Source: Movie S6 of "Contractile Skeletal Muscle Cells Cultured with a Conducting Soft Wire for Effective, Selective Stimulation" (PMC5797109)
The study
The authors grow mouse C2C12 skeletal muscle cells as a bundle around a soft conducting polymer wire (PEDOT/polyurethane), use the wire as a stimulating electrode, and place such bundles in a dish with human THP-1 monocytes to follow how the monocytes behave.

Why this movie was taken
It is the monoculture condition, THP-1 monocytes without any muscle bundles, to be compared with a companion movie in which bundles are present. The cells were seeded on a Matrigel-coated dish. Bipolar constant current pulses (1 mA, 1 ms, 1 µC, 1 Hz according to the legend; the methods give 1 µA) were applied between the PEDOT/PU wire and an external carbon electrode, neither of which is labelled in the frames. Single greyscale transmitted-light view with black side bars; no fluorescent marker. The methods give one image every 10 min for the migration recordings; the total length of this one is not stated. No clock or scale bar is visible.

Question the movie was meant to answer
How do monocytes alone behave while the current pulses are applied, do they move, and if so, is there any preferred direction?

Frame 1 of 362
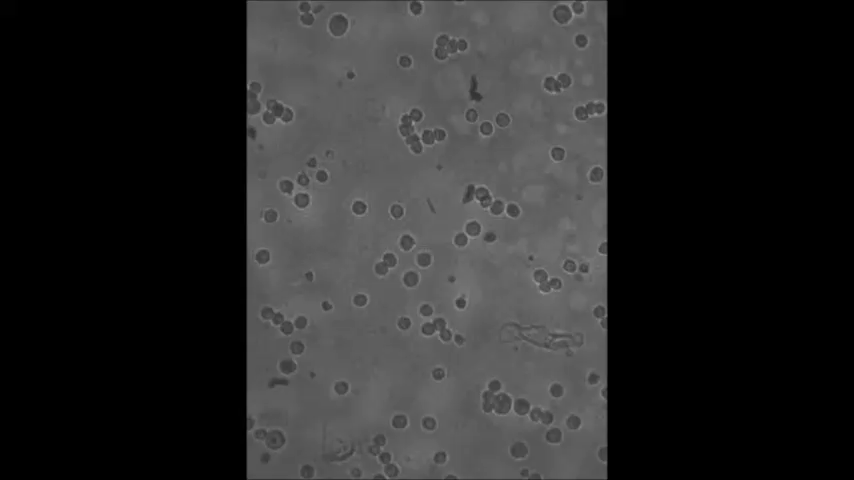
The cells here are THP-1 monocytes, a human leukaemia line that normally grows in suspension, resting on Matrigel, a basement-membrane gel rich in laminin and collagen IV. To crawl, a monocyte must break its symmetry: actin pushes out a front, integrins grip the matrix and myosin pulls up the rear. Chemokine receptors such as CCR2 normally bias that front toward a source. Muscle cells are known to secrete such chemokines, but with no bundle here, the movie asks what the current pulses alone do. Steady electric fields can steer some cells, whereas brief bipolar pulses at 1 Hz leave little net field, so I would expect weak guidance at most.

At the start the monocytes look unpolarised: nearly all are round with smooth, refractile edges, and none shows a clear lamellipodium or trailing tail, which fits weak adhesion. They lie scattered, singly or in pairs, short chains and small clumps, perhaps from cell-cell adhesion, recent division or simply settling together, with no evident gradient across the field. A few much larger cells may be nearing division or polyploid, and the small, dark, shrunken bodies are probably dying cells or fragments. One frame cannot reveal movement; the irregular dark pieces, probably non-cellular, may help separate crawling from passive drift.

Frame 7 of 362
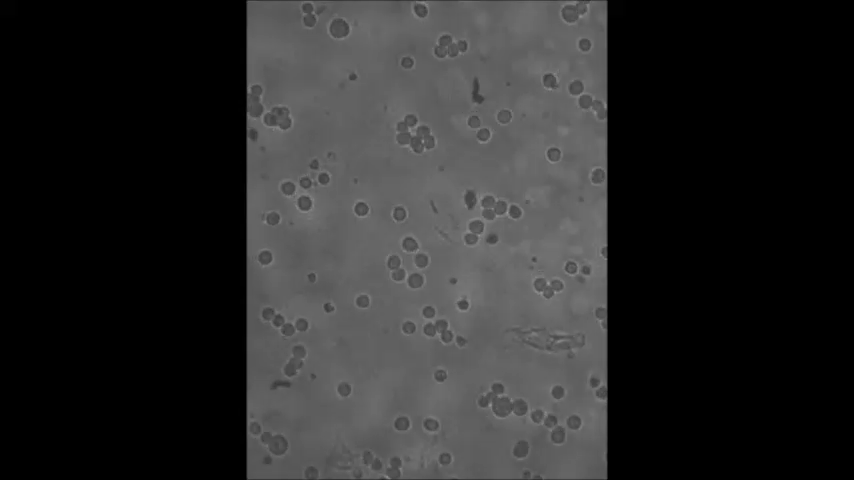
The monocytes are mainly rearranging with their neighbours rather than migrating across the Matrigel. Many isolated cells and the debris share the same small displacement, about a fifth of a cell diameter, which is probably stage or gel drift, so only movement beyond it counts. By that measure the loose chain in the upper centre has folded into a compact cluster, the row beside the dark fragment has bunched up, and a pair near one edge has separated by about a cell diameter. Weak cell-cell adhesion, with small cortical actin protrusions too fine to see here, would let cells roll round one another, though loosely attached cells could also be jostled by fluid.

These displacements point different ways, so the pulses impose no obvious common direction so far. The cells stay round, without a persistent front or tail.

One large, dark body near the lower left is now replaced by two partly overlapping cells. It may have divided, but two cells lying one over the other and sliding apart would look the same, so this is not firm evidence of division.

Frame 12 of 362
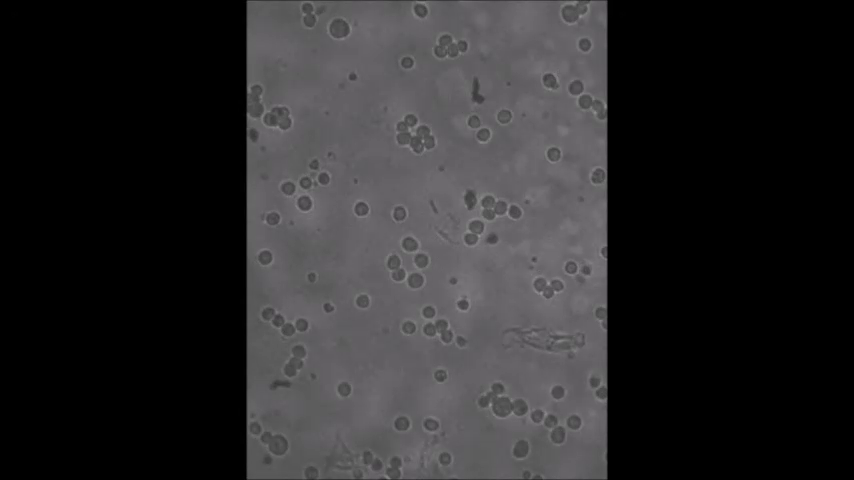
The monocytes show no new behaviour here, because these frames repeat one captured image. Frames 7 to 12 match in every isolated cell, cluster and dark fragment, and the frame-to-frame difference stays well below the jump that brought in frame 7. No biological time has therefore been sampled, and the stillness says nothing about whether Matrigel holds the cells, whether they are resting between moves, or whether the pulses affect them. The slightly clearer threads in the background come from the video settling, not from matrix remodelling by cells.

This also sets how the movie should be read. If captures are 10 min apart, any crawling, rolling or division that happens between two of them appears as a single jump, and a brief protrusion can come and go unseen.

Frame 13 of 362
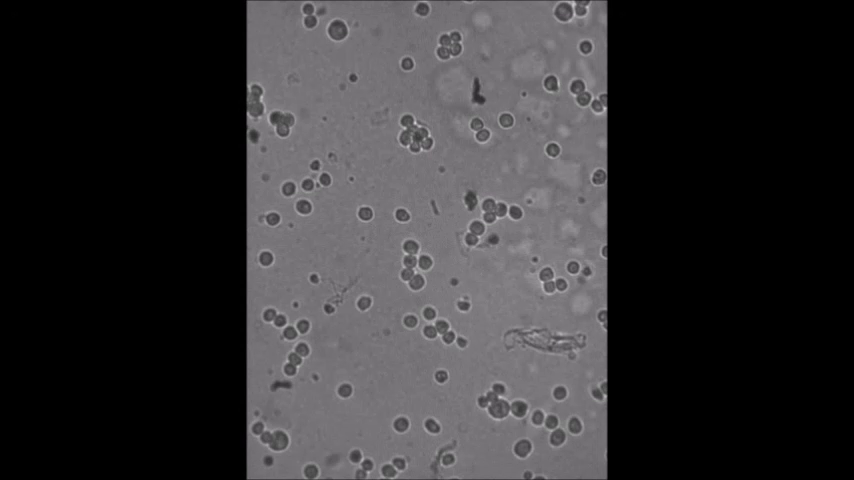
The monocytes shuffle and pack against their neighbours again, without migrating across the Matrigel. The dark fragments barely shift, so these moves belong to the cells. Near the top, a loose foursome closes into a compact square. In the centre, one cell crosses about a cell diameter to line up beneath its neighbour, a triplet further to the right pivots, and cells near the lower edge shift the opposite way, so the pulses still give no shared direction. A few cells are slightly oval, but none shows a clear lamellipodium or tail. Weak cell-cell adhesion with small cortical pushes could do this; so could jostling of barely attached cells.

Because frames 7 to 12 repeat one image, all these moves fall within a single capture interval, about 10 min at the stated rate. That is fast enough for loosely attached cells to change partners between looks. The brightness and focus change abruptly at the same moment, so cell outlines and dark centres should not be compared across this step.

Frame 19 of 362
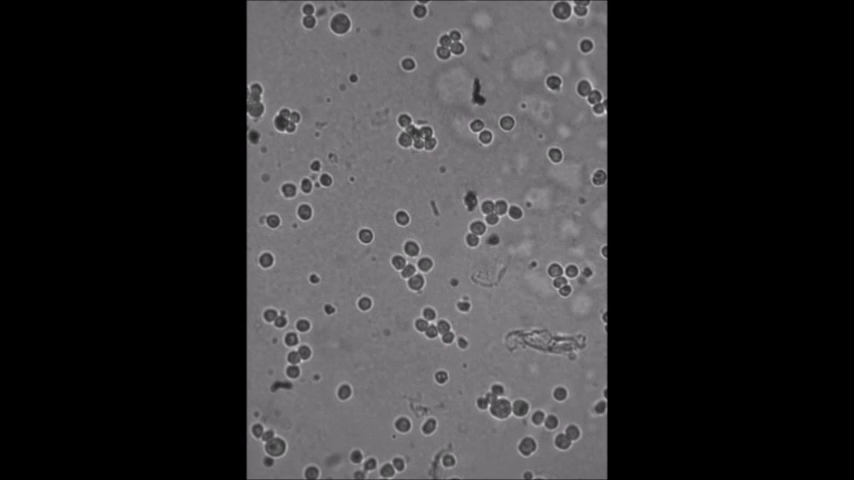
The monocytes keep making short, individual moves and regrouping, without common guidance. In the centre-left, one lone cell travels about one and a half cell diameters while its nearest single neighbour hardly moves, which argues against a bulk current. Another cell joins the chain below the central group, and the triplet on the right opens and takes in a nearby single cell. Those moves run in different directions, so the pulses still impose no axis.

Some weak, intermittent crawling is probably involved. If these cells are about 14 µm across (assumed, as there is no scale bar), a completely free one should wander by roughly half to three-quarters of a diameter in ten minutes by thermal motion, so this step is two to three times larger. The typical cell, by contrast, shifts only about a tenth of a diameter, less than free diffusion would give, which suggests that Matrigel lightly holds most of them. An oval cell swings its long axis round almost in place, suggesting no stable front. Flow is not excluded: fine threads have vanished and others appeared, so loose material probably drifts above the gel.

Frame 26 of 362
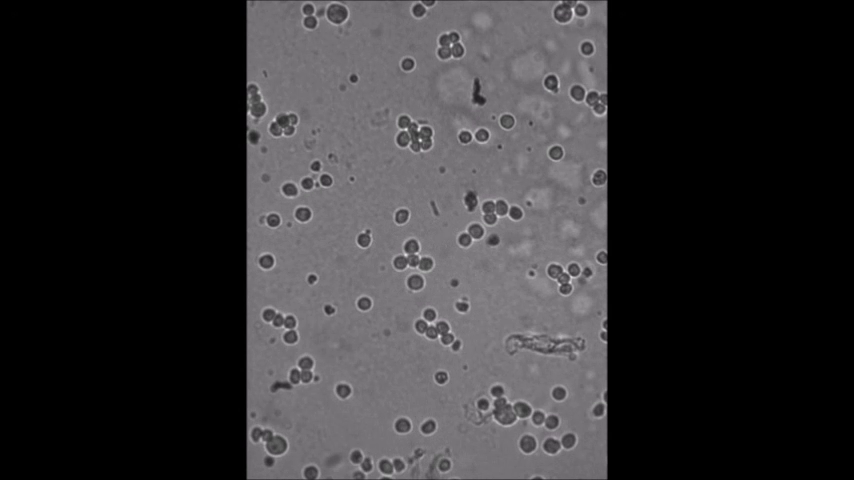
The monocytes swap neighbours rather than travel together, which suggests that their cell-cell contacts are weak and easily reversed. In the central group, a small cell slides in between two neighbours and loses touch with the larger cell below. At the left, the long column splits: one cell steps about a diameter to complete an upper group of four, while the lower three pack into a triangle. Homotypic monocyte clusters are often held by LFA-1 and ICAM-1, but nothing here identifies the molecules.

Several of the longer steps lean toward the same side, yet others run differently, many single cells stay put, and the dark fragments do not move. With the electrodes unlabelled, one such interval is no evidence of guidance. Steps of about a diameter without a visible front or tail fit brief, unstable actin protrusions, but loose threads again disappear and appear elsewhere, so fluid could contribute. The large cells remain undivided.

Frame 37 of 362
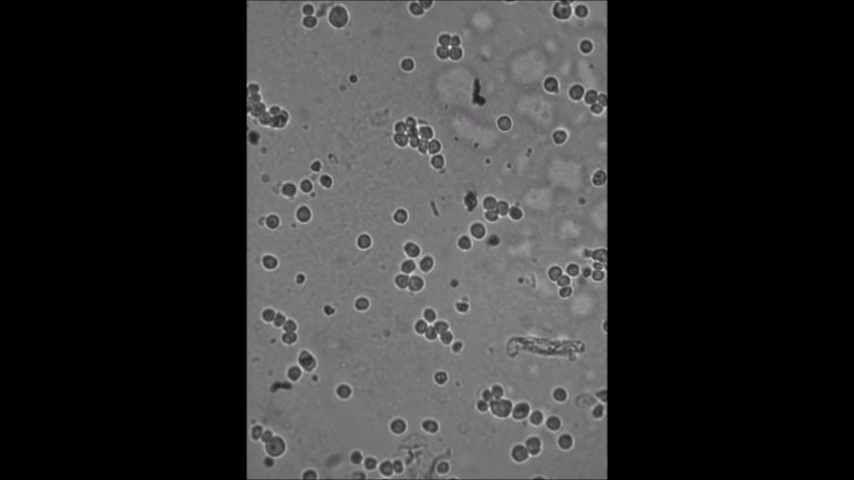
The monocytes are gathering into larger groups, and a few now keep a direction over two successive captures. A pair near the central cluster first crosses more than a diameter to reach it, then swings round to its lower side while still touching. At the left, the compact group of about five shifts as a unit and meets the cells at the edge. Cell-cell contact probably retains cells that meet, but contacts still loosen: one cell leaves the row in the middle and settles beside the large cell below.

Several of the longest moves share a side, yet one single cell advances at right angles in both steps, and most isolated cells stay put. A small, shrunken, probably dead body also shifts about a diameter toward that shared side, then stops, so passive flow could explain part of the lean, which is not yet evidence of guidance.

In the lower-left trio, two cells now appear as one larger body, more likely overlapping than fused. The large cell near the top has lengthened but not divided.

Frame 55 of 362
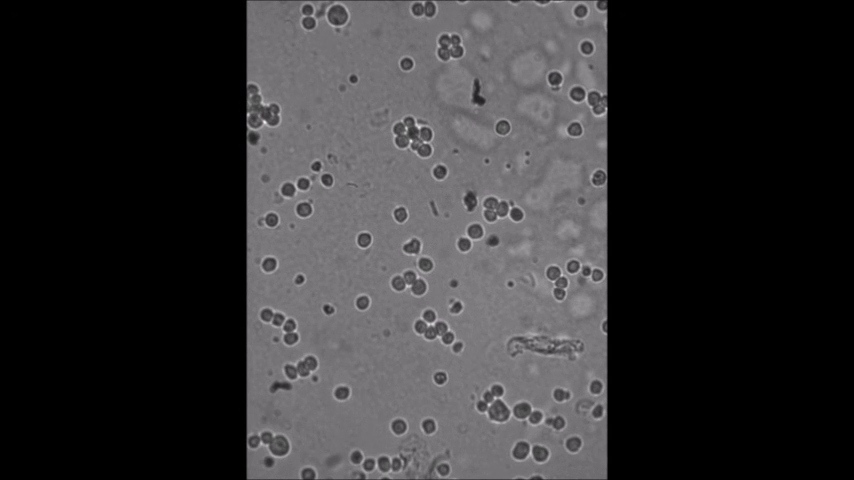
The stacked monocytes in the lower-left trio slide apart, which shows how easily these soft cells climb over one another. Beside the dark fragment there, the enlarged body with a dark band is replaced at the next capture by two touching cells. This restores the three cells present at frame 26, so the band was where two outlines crossed, as I suggested earlier, rather than a metaphase plate. No division is evident in this interval.

Cell contacts also loosen: the upper-central cluster packs tighter while its lowest cell is left behind, and the pair near the lower right opens slightly. One cell at the upper right advances about a diameter outward, but neighbours and isolated cells elsewhere mostly hold position, so no shared direction emerges.

One cell above the central group changes from smooth and round to lobed over the last two captures. This could be cortical blebbing, where membrane bulges away from contracting actin, either as a transient motile attempt or early apoptosis; it has barely moved. Small bodies beside two lower-right cells may be blebs or captured debris.

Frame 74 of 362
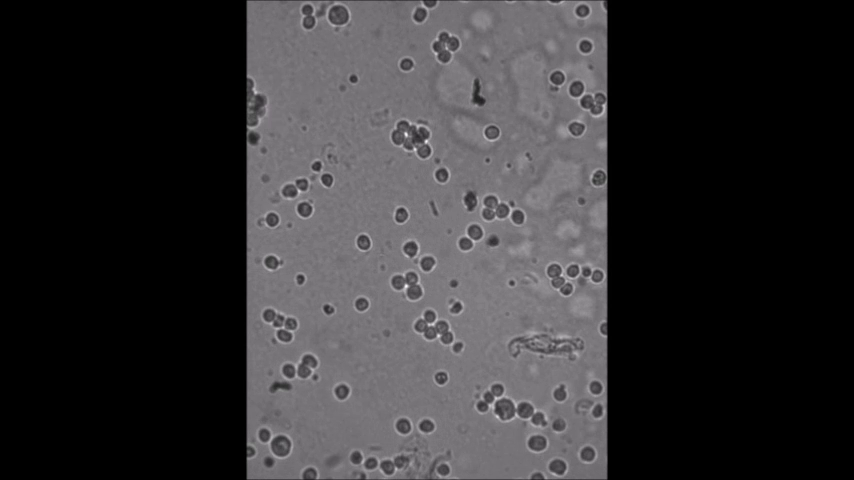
The largest cell in the lower-right cluster shows the clearest sign yet of active polarity: it starts angular and pressed against three small neighbours, then pulls free, leaving a short process pointing back at them, and joins the large cell on its other side. The process could be a myosin-retracted rear or a membrane tether stretched at the old contact. It then vanishes, and the cell becomes oval and finally ragged-edged, probably from cortical contractions. The cell shifts less than a diameter and does not divide, so this polarity is short-lived.

The lobed cell above the central group rounds up again, which makes early apoptosis less likely than transient blebbing. One of the small bodies at the lower right now lies against a neighbouring cell instead, favouring captured debris over a bleb.

The lower-right pair separates and its cells move outward, the left-edge cluster shifts the opposite way, and a lone upper-right cell also moves against the pair. Dark fragments stay put. The pulses still impose no common direction.

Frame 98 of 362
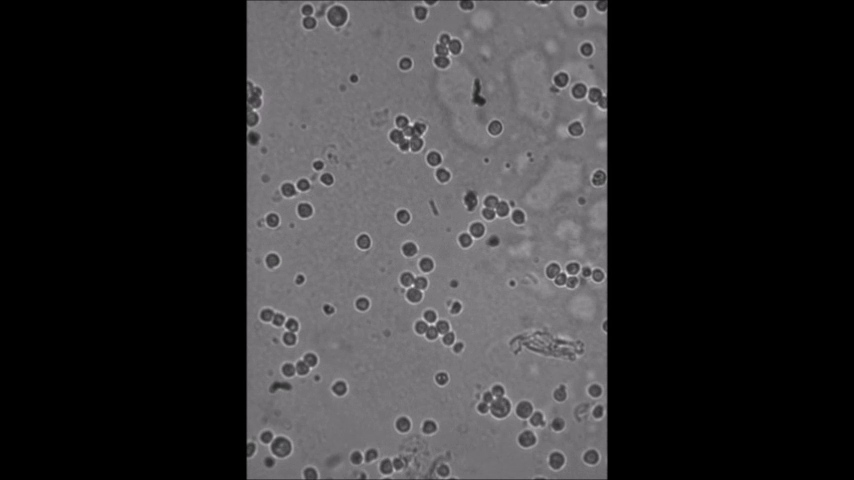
The monocytes keep exchanging partners, and one cell visibly peels out of a cluster. The lowest cell of the upper-central group moves outward stepwise, first drawing the group into a short chain. It then comes away beside a lone cell below, while the others round up behind it. Contacts therefore hold briefly but yield to small forces, probably cortical pushes.

At the left, a small knob beside an isolated cell sits first on one side, then underneath, then on the opposite side, and is gone by the end, leaving a smooth cell that has barely moved. This could be a bleb travelling round the cortex, or debris carried by a rolling cell and then shed or engulfed. Another cell nearby turns angular, then lobed, then round.

The ragged large cell at the lower right becomes smooth and rejoins its three small neighbours, supporting reversible contraction over death. Cells at the upper right move outward, but the left-edge cluster and a large lower-right cell go the opposite way, so still no guidance appears.

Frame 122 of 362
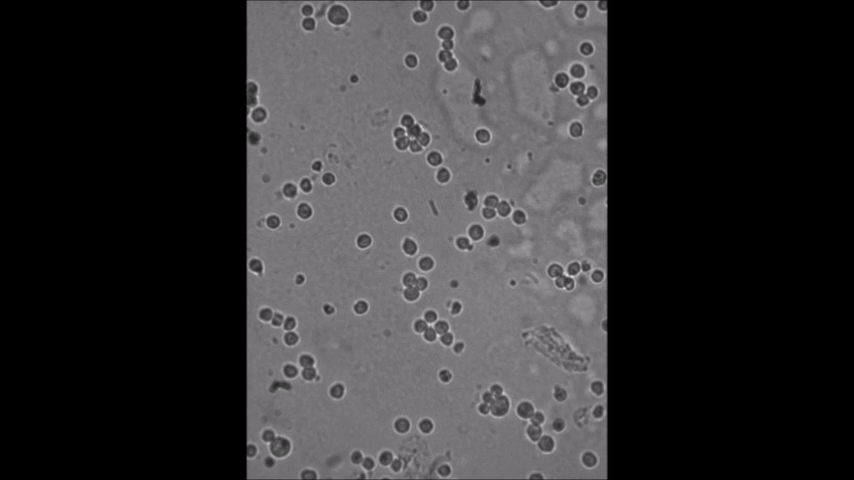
The monocytes keep making and breaking contacts, and the large lower-right cell now does so reversibly. It leaves its three small neighbours to touch the large cell on its other side, then returns, repeating its earlier excursion. Such shuttling fits transient cortical pushing with weak adhesion at both contacts, without a lasting front.

The best sign of self-driven movement is a lone cell at the left. It turns angular and lobed over several captures before stepping about one and a half diameters outward in one, and ends with a small point on its trailing side, perhaps a retracting rear. Below the large cell, two cells close up into a chain. The foursome near the top opens into a line, while the upper-central cluster stays compact.

Several of the longest moves share a side, but a left-edge cell goes the opposite way, and the upper-right cells reverse their earlier outward motion, so guidance remains unsupported. The fibrous mass swings round while nearby cells hold position, so disturbance of loose material need not move the monocytes.

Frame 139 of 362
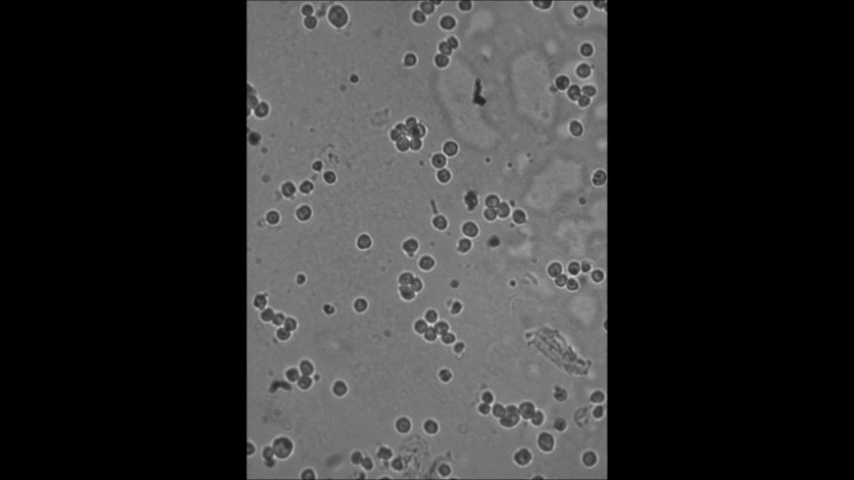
Individual monocytes now make the longest steps so far, and they head different ways, so the pulses still set no common axis. Near the centre, a lone cell crosses about two diameters over successive captures to reach a pair. Another beside the rod-like fragment moves more than two diameters the opposite way in the final capture, while fragments and many neighbours stay put. Such steps argue for brief bursts of crawling, probably driven by transient actin protrusion, though local flow carrying a detached cell remains possible.

The lone left-side cell stays lobed, then moves more than two diameters to join the chain below. It travels toward the side where I saw its point, so that point was not a lasting rear.

The large lower-right cell again pulls toward its large neighbour, this time taking one small companion along, and ends distinctly lobed; contraction or early division could explain that. Two cells leave the chain beyond it and then separate.

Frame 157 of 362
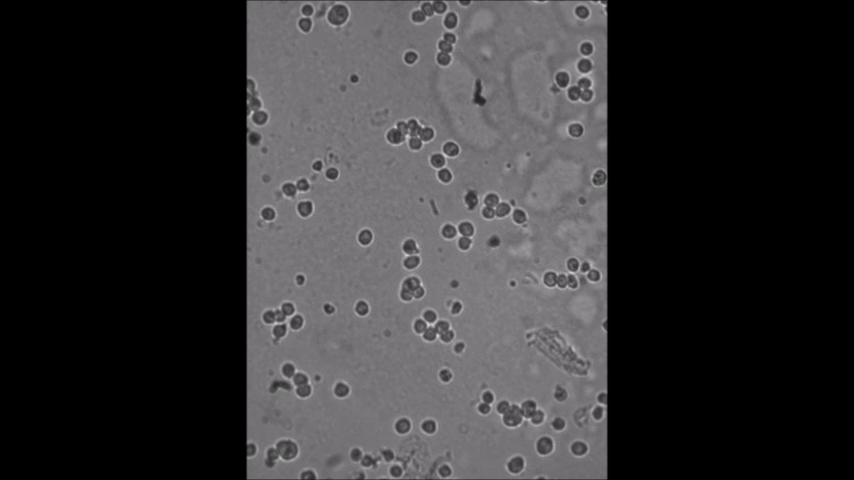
One monocyte of the compact central trio probably divides. At frame 139 its large lowest cell was dark on one side; at the next capture two small cells occupy its place, making four. Their small size and the loss of the large cell favour division over a hidden cell coming into view. The group then packs closely enough to show only three outlines, with a dark band where cells cross.

The same softness shows in the left chain, where five cells become four outlines as the upper two seem to merge into one large, dark body with a band across it, then five separate outlines return. Because the count is restored, these two cells overlapped, and a dark band alone is not evidence of metaphase.

Just above the central group, one cell loses its small point, then shows one on another side as a neighbour moves about a diameter to touch it. This fits transient blebs or protrusions, not a stable front. The cell beside the rod leaves it and joins the central pair, travelling the opposite way to that neighbour. Elsewhere, the upper-central rosette opens into an arc and the trio by the dark fragment into a row. No common direction appears under the pulses.

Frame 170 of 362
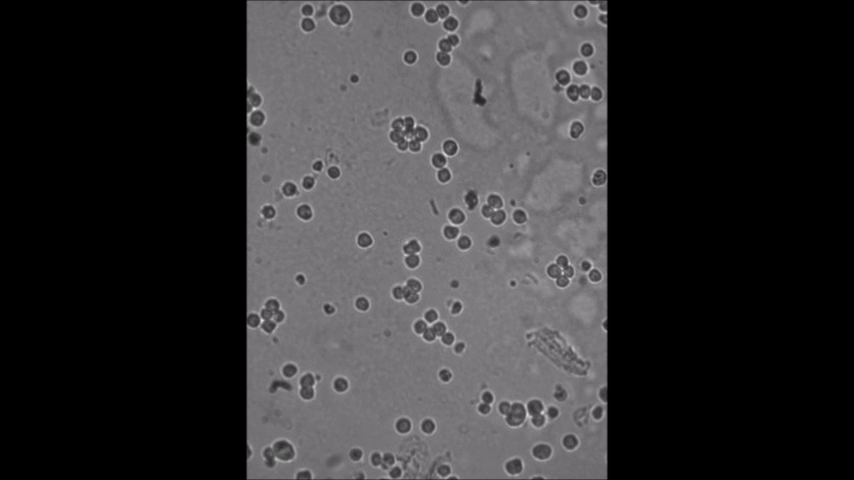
The monocytes are closing open groups into compact ones while loosening others, so contact is sticky but not permanent. The upper-central arc curls into a rosette, then tightens round a central cell. Its six outlines become about seven as the enlarged, dark left member gives way to smaller cells; since about seven were already visible at frame 151, two overlapped cells coming apart is likelier than division. On the right, a three-cell row folds and takes in a neighbour to form a foursome. Rounding up like this is what weak adhesion would favour, since it increases shared contact.

Meanwhile the central foursome unpacks, still showing a banded overlap, and one member ends on its outer side. One cell leaves the trio by the dark fragment. The left group briefly shows fewer outlines before five return, again favouring overlap over mitosis. The cell that carried the small point is now lobed but has hardly moved, consistent with unproductive cortical contraction.

The left group shifts one way and the upper-right trio unfolds the other, so the pulses still give no common direction.

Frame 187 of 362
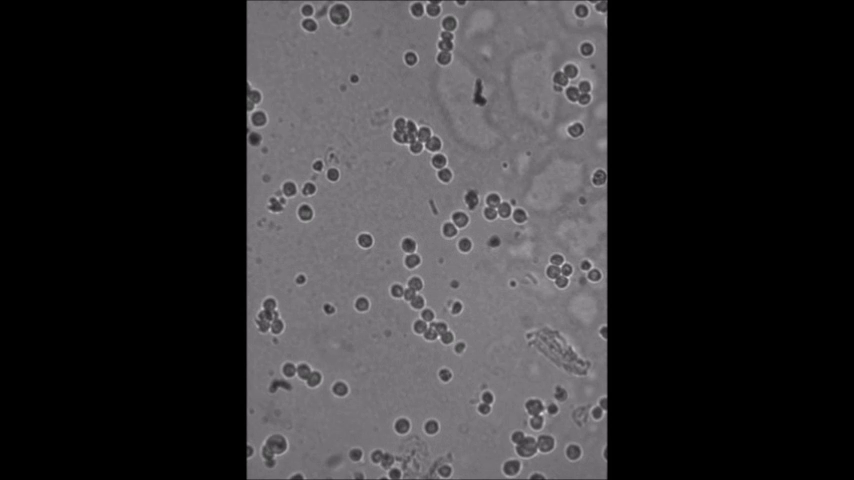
One isolated monocyte at the left is probably dying by apoptosis. It becomes ragged and knobbly over two captures, then appears as a cluster of small dark bodies. In apoptosis, caspase-3 cleaves ROCK1, whose unrestrained activation of myosin makes the cortex bleb and can break the cell into such pieces. Nothing here ties this to the pulses, because some death is usual in THP-1 cultures. One member of the left group also looks ragged now, though overlap could explain that.

Other blebbing is reversible: the lobed cell above the central trio becomes smooth again, while a small cell to the left turns knobbly, elongates, then shortens without travelling far.

At the lower right, the large cell leaves its cluster with one small companion and joins another large cell, covering most of the distance in the last capture. The upper-central rosette opens as a nearby cell bridges it to the pair below. That cell and the large one move differently, so guidance remains unsupported.

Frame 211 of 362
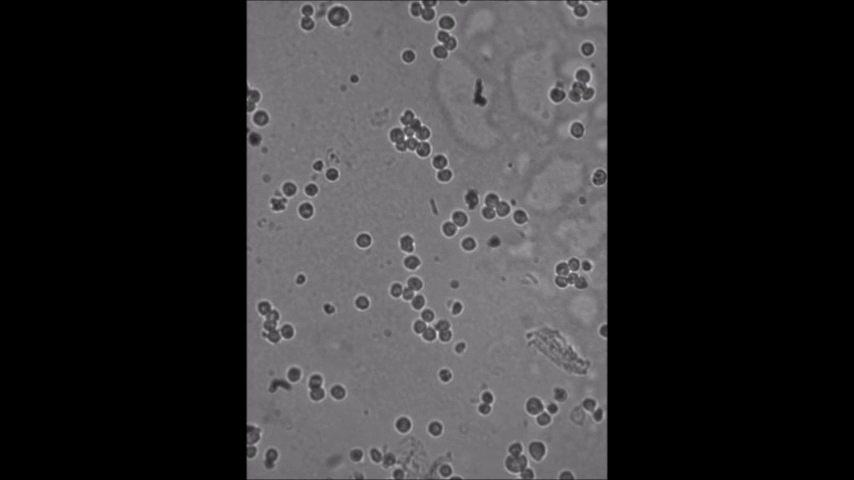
The large monocyte at the lower left leaves its small companions and reaches the field edge, moving about its own diameter. It first becomes oval with a dark band, then ends ragged, so contraction may accompany the move. Early mitosis is possible, but no daughters appear.

In the left group, the knobbly cell stays knobbly as five packed cells unfold into a bent chain, favouring real blebbing over the overlap I suggested at frame 187. The broken-up cell nearby remains a cluster of dark bodies, supporting death, with no sign of engulfment by neighbours. By contrast, the cell above the central group becomes lobed, rounds up, then lobes again, fitting repeated, reversible cortical contraction.

Contacts are still exchanged: the upper-central cluster compacts and loses its bridge to the pair below, one cell leaves the trio by the dark fragment, and the right-hand foursome opens and takes in two neighbours. The joining cell moves inward while the large lower-left cell moves outward beyond its companions, and many single cells stay put, so local adhesion and contraction explain this better than guidance by the pulses.

